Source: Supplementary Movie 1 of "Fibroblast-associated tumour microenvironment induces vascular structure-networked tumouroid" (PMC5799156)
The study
The authors build a 3D lung cancer model in a PDMS microfluidic device and test what fibroblasts do in it. A549 human lung cancer cells, then NIH3T3 mouse fibroblasts, each suspended in type I collagen, are spun down into microwells; HUVECs (human endothelial cells) are then seeded in the adjoining culture medium channel. A passive pump supplies medium continuously.

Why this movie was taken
To follow the cells and collagen in the device over time when fibroblasts are included. It is a single greyscale transmitted-light view from an automated live imaging system (JuLI Stage), with no fluorescent marker, so cell types are not distinguished by colour. No clock, label or scale bar is visible in the two frames supplied. Images were captured every 30 min; the legend says the movie covers about 2 days, at about 30 min per second of movie (possibly meant per image). The time after seeding at which it starts is not stated, and scale is unknown.

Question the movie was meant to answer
How do the arrangement, shape and position of the cells and matrix in the microwell and channel change over time, if at all?

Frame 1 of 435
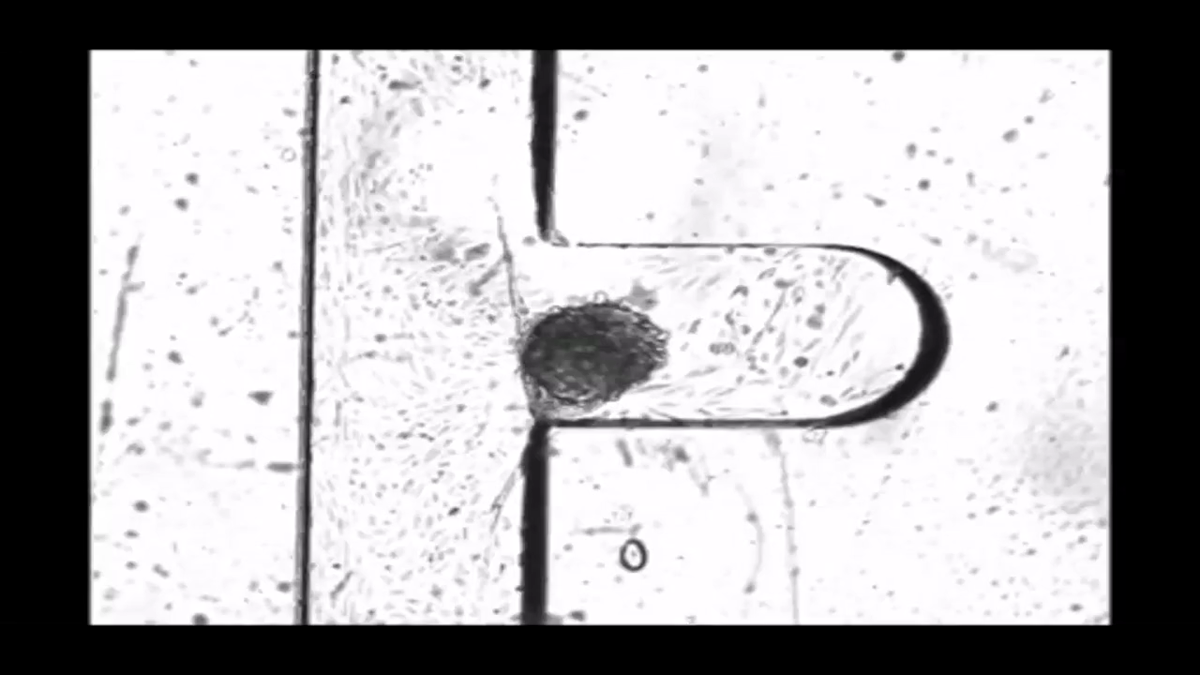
This device places a small tumour tissue beside a perfused channel: A549 carcinoma cells and NIH3T3 fibroblasts are packed in collagen inside a microwell, and HUVECs are seeded in the channel that supplies them with medium. Fibroblasts normally grip collagen fibres through integrins and pull with actomyosin, so a gel that is poorly anchored to its walls shrinks and draws its cells together. The movie asks whether tissue, matrix and endothelium rearrange when fibroblasts are present.

Here the system already looks remodelled. Instead of filling the well, much of the tissue forms a compact, light-blocking mass at the channel mouth, with a cobbled rim of tightly packed cells. Fibroblast-driven contraction probably condensed it, though no earlier frame shows this, and A549 cohesion could contribute. Deeper in the well, scattered spindle-shaped cells lie spread, many roughly aligned, mixed with rounder ones; the spindles are probably fibroblasts that left or were left behind by the mass, but endothelial cells could have entered too. Small elongated cells cover much of the channel, consistent with an attached HUVEC layer, apart from a sparse patch upstream or downstream of the mouth. A thin strand runs from the mass along the channel edge, possibly collagen or cells under tension.

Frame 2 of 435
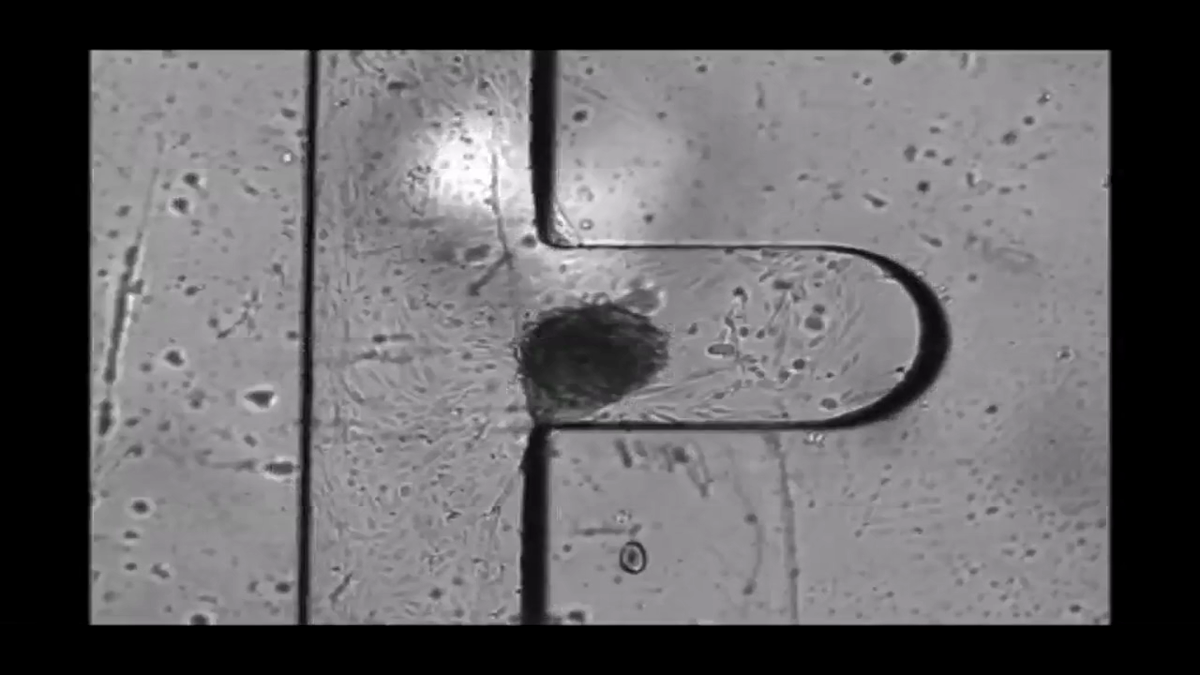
The tumour–stroma mass holds its size, shape and place at the well mouth, so no further contraction or spreading is measurable over this step, probably one imaging interval or less. That fits a tissue whose main compaction came earlier, or one where contraction is too slow to show yet. The exposure and probably the focus changed between the frames, so the mass's darker interior and less cobbled rim are not evidence of denser packing.

The new contrast does reveal more of the tissue: faint spindle cells lie in the seemingly empty gap between the mass and the well wall, and a small rounded lobe abuts the mass on its well-facing side. The sparse channel patch I noted earlier coincides with an overexposed area, so endothelial coverage there cannot be judged. The strand along the channel edge remains, but its link to the mass is fainter, and focus alone could explain that. A short oblique line meets the strand; it is blurrier than the strand and may be a separate structure in the channel rather than a branch.

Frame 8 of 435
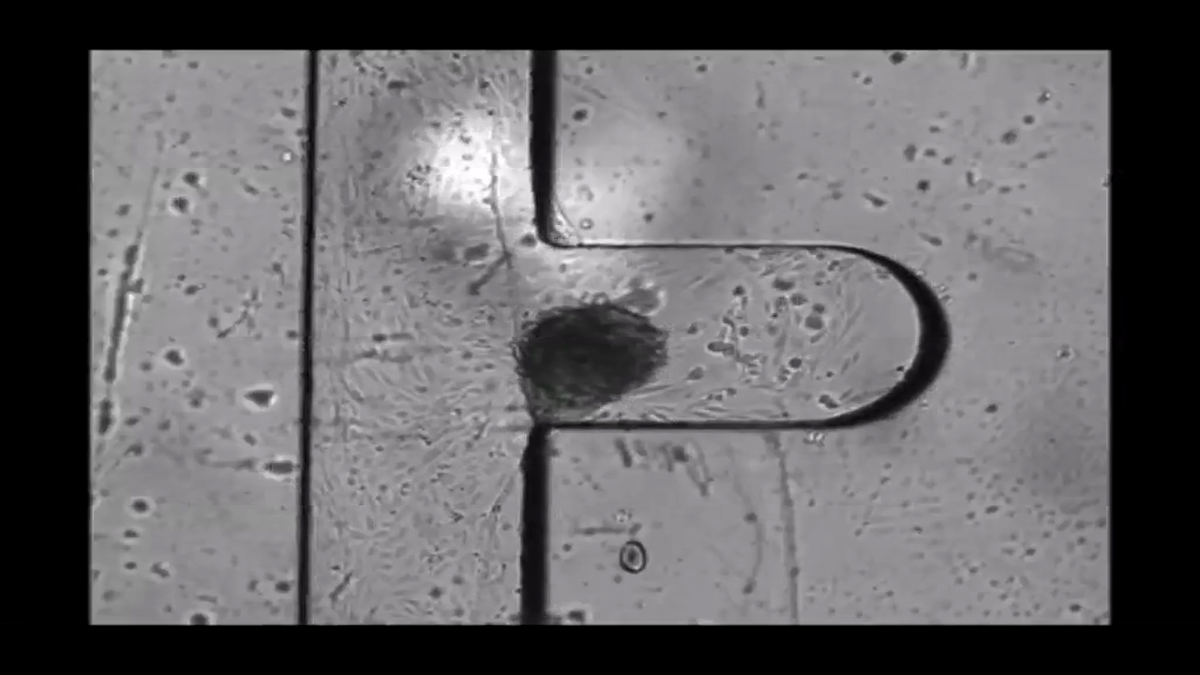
Single cells deeper in the well are reshaping while the compact tumour–stroma mass beside them stays put. Several long, thin outlines between the mass and the scattered cells shorten or fade, and small oval or rounded bodies now lie near the mass's well-facing flank and within the looser group. Spindle cells probably withdrew processes or crawled to new spots as their actomyosin pulled against weaker adhesions. Rounding for division, or rounded cells drifting in with the medium, would look similar, and a slight focus shift could account for some of it, although the well walls look equally sharp. These changes arrive as one step after several nearly identical frames, so they probably reflect a single imaging interval rather than gradual motion that can be followed.

The mass keeps its outline, adjoining lobe and position at the mouth, so any ongoing contraction remains too slow to measure, and the channel cells show no clear rearrangement.

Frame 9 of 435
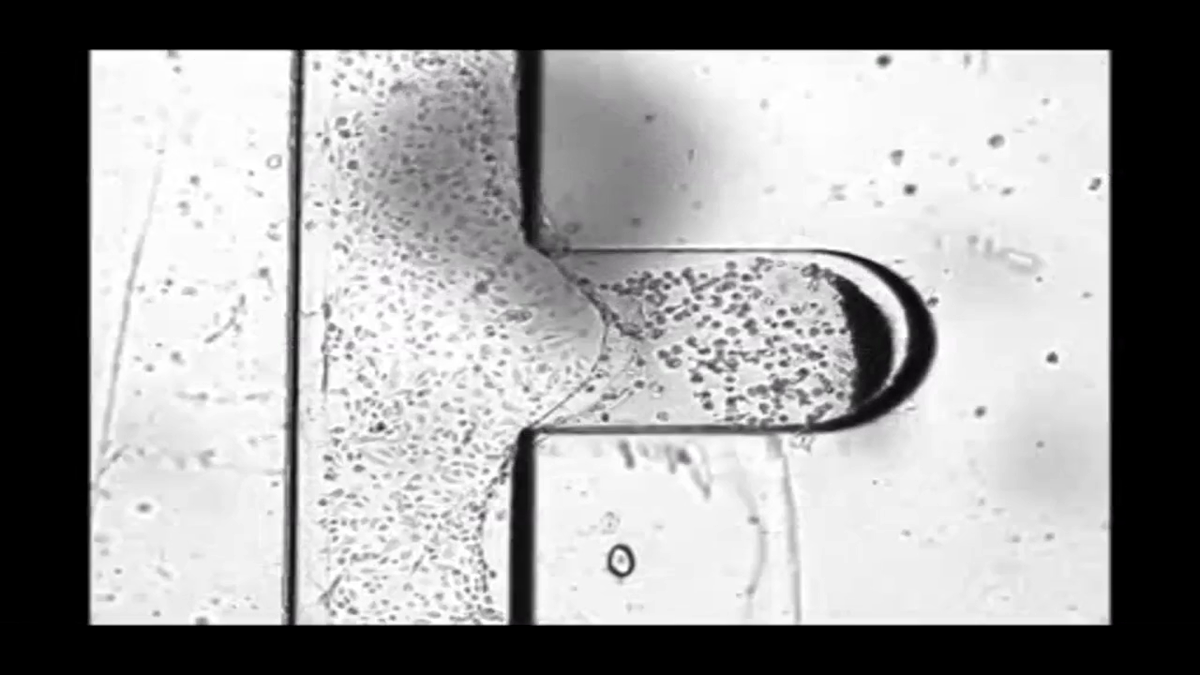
The tissue now looks uncontracted: rounded single cells hang dispersed through the well, and a dense, light-blocking crescent of cells lies along its far end, probably the pellet left by centrifugation. A mass cannot plausibly disperse like this in one imaging interval, and the same PDMS marks identify the same well, so the movie has almost certainly jumped back to an early time. Frames 1–8 were therefore probably a preview of a late state, not the starting point my earlier notes assumed.

The cells near the mouth sit behind a thin, curved boundary attached at both corners, probably the collagen surface, bowed inward by its meniscus or by early contraction. A clear gap separates the crescent from the end wall, so it may already have detached there. In the channel, HUVECs are attached but mostly short and separate, not yet the more elongated, continuous layer seen before. Together the two states suggest that fibroblast traction later gathers the cells and matrix toward the mouth.

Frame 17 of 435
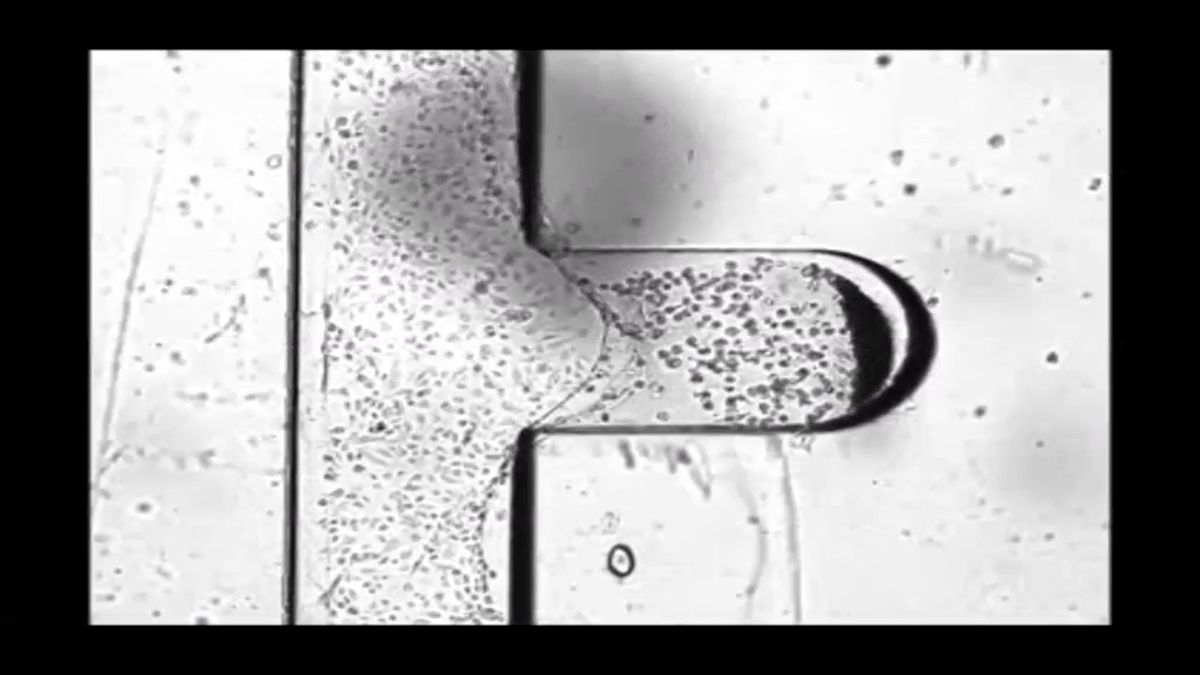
No cell or matrix rearrangement is visible over this interval: the rounded cells in the well, the curved collagen boundary, the dense crescent and the gap behind it all keep their shapes and places, as do the HUVECs in the channel. This stillness is probably not biological. Attached endothelial cells usually shift or change outline within half an hour, and here even the small ones match cell for cell, so these frames most likely repeat a single captured image. They therefore cannot show whether fibroblast traction has begun.

The crescent's inner edge is ragged and studded with cell-sized bumps, which supports a packed cell pellet, although light bent at a curved gel or liquid surface could add to its darkness. The clear gap could be collagen pulled off the end wall, as I suggested, or cell-free gel or fluid left from loading; without motion, detachment remains a guess.

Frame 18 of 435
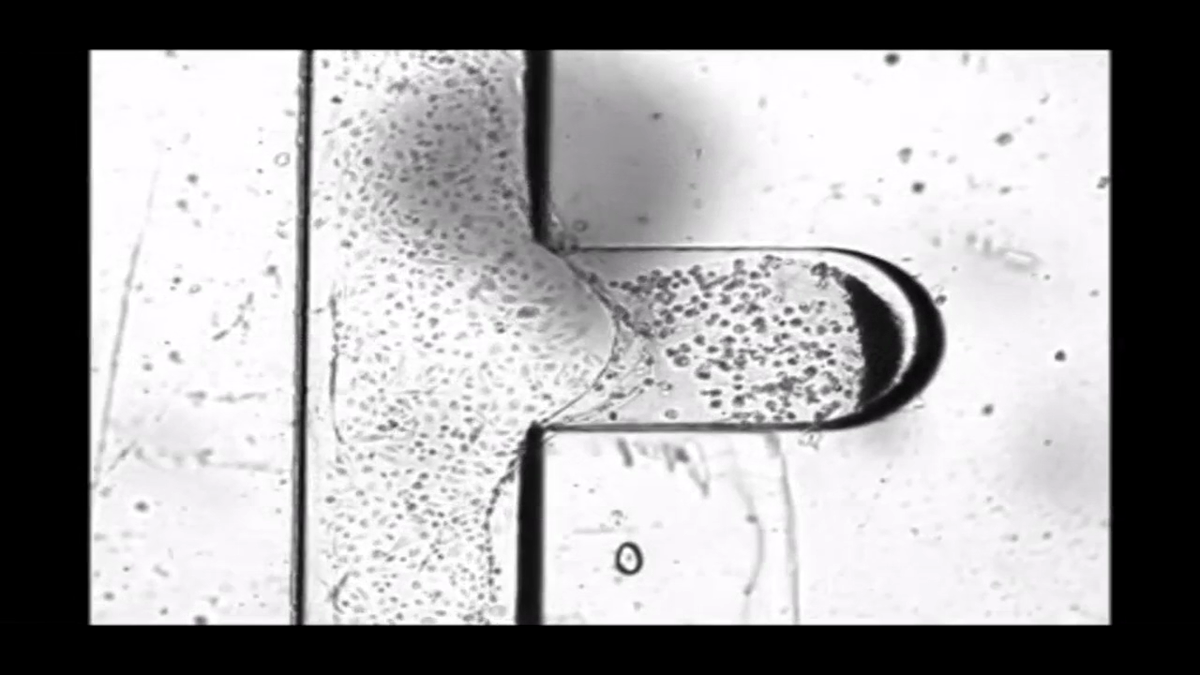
The channel endothelium is the more active part of the system: about a quarter of the HUVECs sampled no longer match, having crawled, reshaped or faded, while nearly all cells in the well beside them still match one for one. Many HUVECs now look fainter and less sharply outlined, probably because they are flattening onto the substrate, though focus could contribute. The whole device shifted slightly, which ends the run of repeated images but is not tissue movement. The thin strand along the far channel edge appears longer and hooks inward, perhaps cells or matrix being pulled there, or a stretch that has come into focus.

In the well, the cells stay rounded and dispersed, and the curved boundary keeps its bow and corner attachments, so no gel contraction is evident yet. The gap behind the dark crescent keeps its width, so the gel is neither peeling further off the end wall nor moving back toward it. The crescent's identity stays open: its ragged inner edge suits packed cells, but its near-uniform blackness could also come from a liquid surface around an air pocket trapped in the PDMS well.

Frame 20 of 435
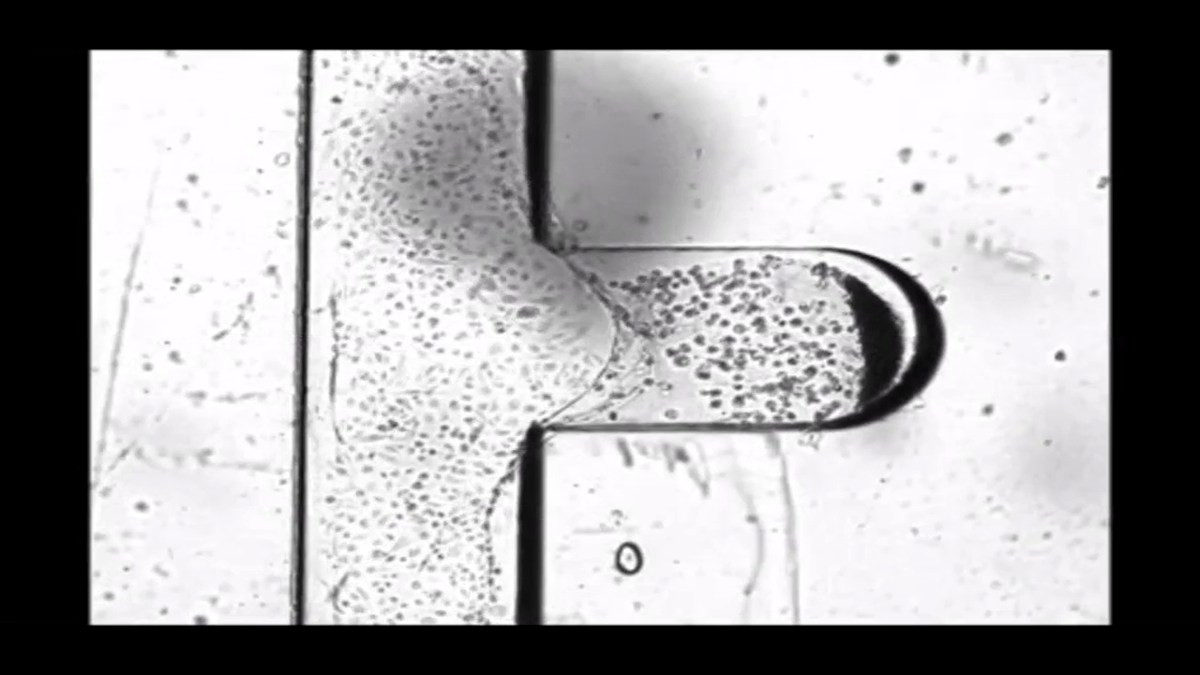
Neither the endothelium nor the well visibly changes over this interval: the HUVECs, the rounded cells in the collagen, the curved boundary and the dark crescent all match cell for cell. As before, this is probably one captured image held for several movie frames, so it says nothing about whether traction or migration has paused.

The held view does show that the gel surface is not a simple smooth edge. Behind the main boundary, fine strands fan from one corner of the mouth into the well, with a few cells strung along them, while the collagen just beyond holds few cells. These may be collagen folds or bundles pulled taut by early fibroblast traction, or layers left when the two cell suspensions were spun in one after the other. My earlier statement that no contraction is evident therefore applies only to movement; some contraction could already have happened.

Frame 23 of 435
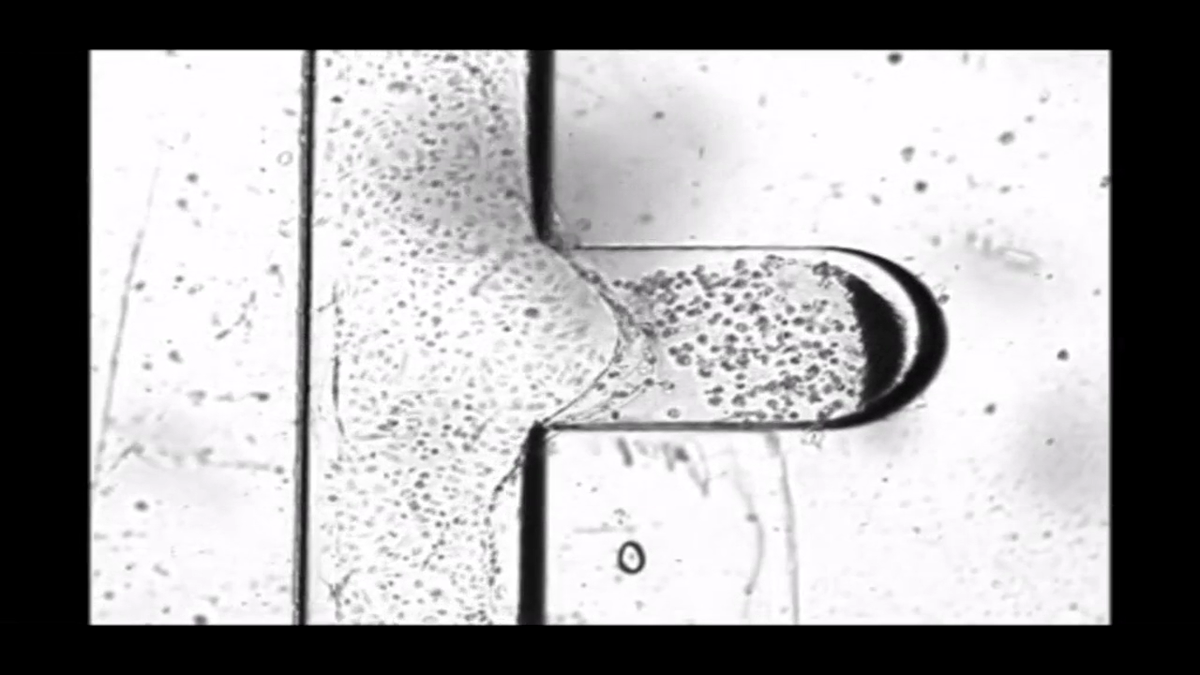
The endothelium shifts only a little, and the collagen barely moves. The change arrives as one step, with a small shift of the whole device, so it probably represents one new image. Nearly nine in ten of the HUVECs sampled in the channel still match one for one; the rest have probably crawled or changed outline, so movement over one imaging interval is modest. Near the mouth, one large dark body stays in place but becomes smaller and rounder, perhaps a cell retracting or a clump shedding cells. Many nearby cells still look small and faint, so the continuous layer has not formed; focus may also affect their outlines.

In the well, the curved boundary keeps its bow and corner attachments, and the cells strung along the strands behind it stay put. Any traction there is therefore balanced by anchorage or still too weak to move the gel. The inward hook on the far-edge strand persists without clearly lengthening, so it is a real feature, but nothing shows it is being actively pulled.

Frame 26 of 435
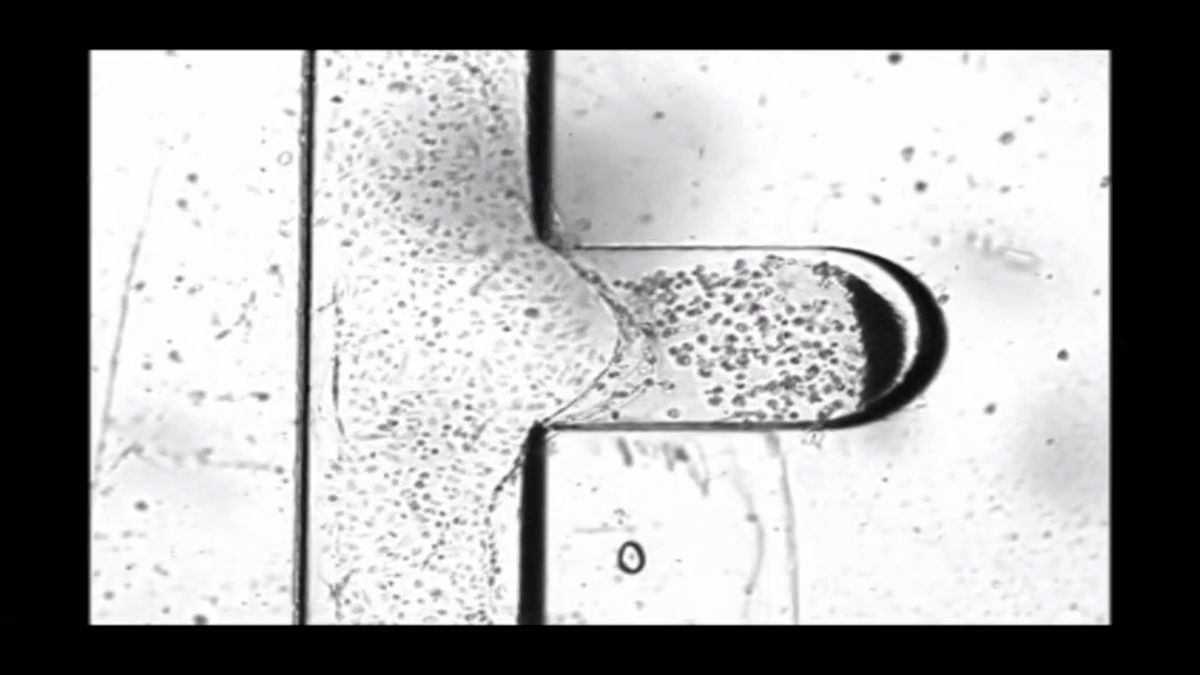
Neither the endothelium nor the tumour–stroma gel changes over this interval. The HUVECs match cell for cell, and the boundary, strands and rounded cells keep their places, so this is probably the same captured image held again. It cannot show whether traction or migration has slowed.

The held view does show that the gel is uneven. Cells crowd against the boundary on one side of the mouth, while the collagen near the other corner holds few. The cell-filled region also stops short of one side wall, leaving a clear band, yet reaches the opposite wall. That band could be an early loss of anchorage or simply cell-poor collagen left by loading. Because fibroblasts were loaded after the A549 cells, the strand-bearing zone at the mouth may be fibroblast-rich and the rounded cells deeper in mostly A549. If so, pulling would probably start near the mouth, but without labels that remains a guess.

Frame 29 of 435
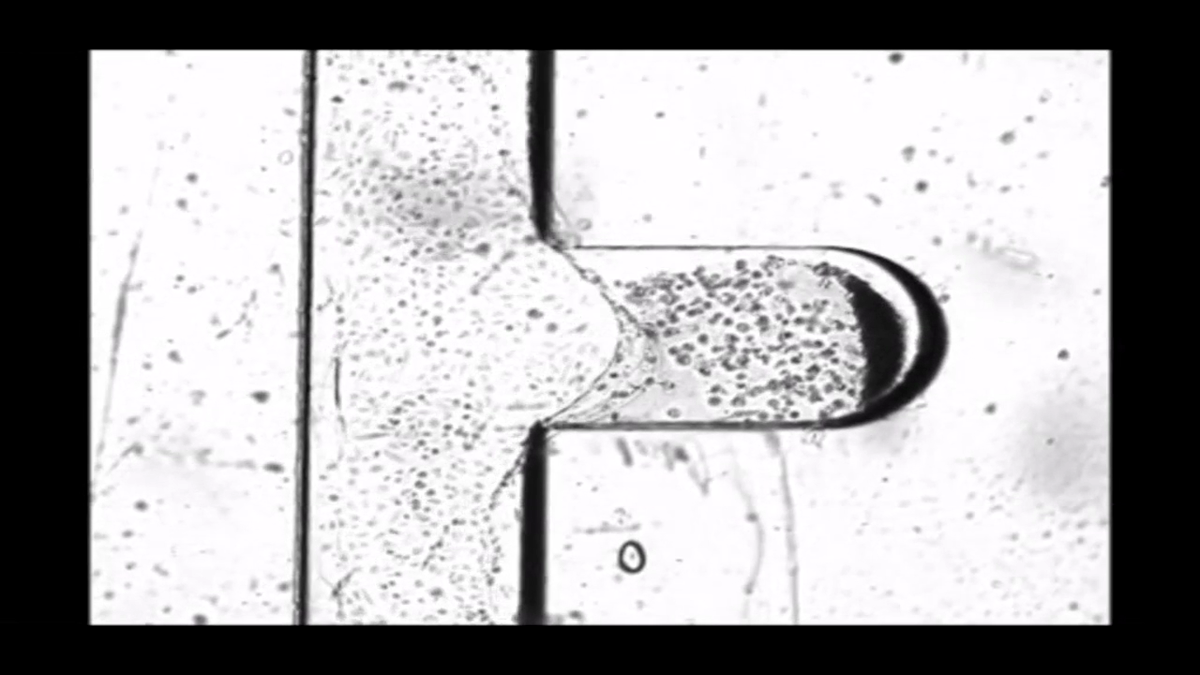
The endothelium again changes only modestly over one new image, while the tumour–stroma gel holds its position. More than four in five of the HUVECs sampled in the channel still match one for one, and the rest have probably crawled or reshaped. A second dark, compact body now sits beside the one that stayed put near the mouth, where a fainter, broader oval cell lay before. It is probably that attached cell rounding up, to divide or because it is losing adhesion, though a loose cell settling on top of it is possible. Cells along the channel side of the curved boundary look fainter and shorter, but the illumination also changed there, so flattening or retraction cannot be inferred.

The boundary keeps its bow and both corner attachments, and the cells strung along the strands match their earlier places. If new images keep arriving about every six movie frames, the sequence from frame 9 would hold about 70, or roughly 35 h at 30 min each, somewhat short of the two days stated. The gel has thus probably stayed still for an hour or more, so any substantial contraction has yet to begin.

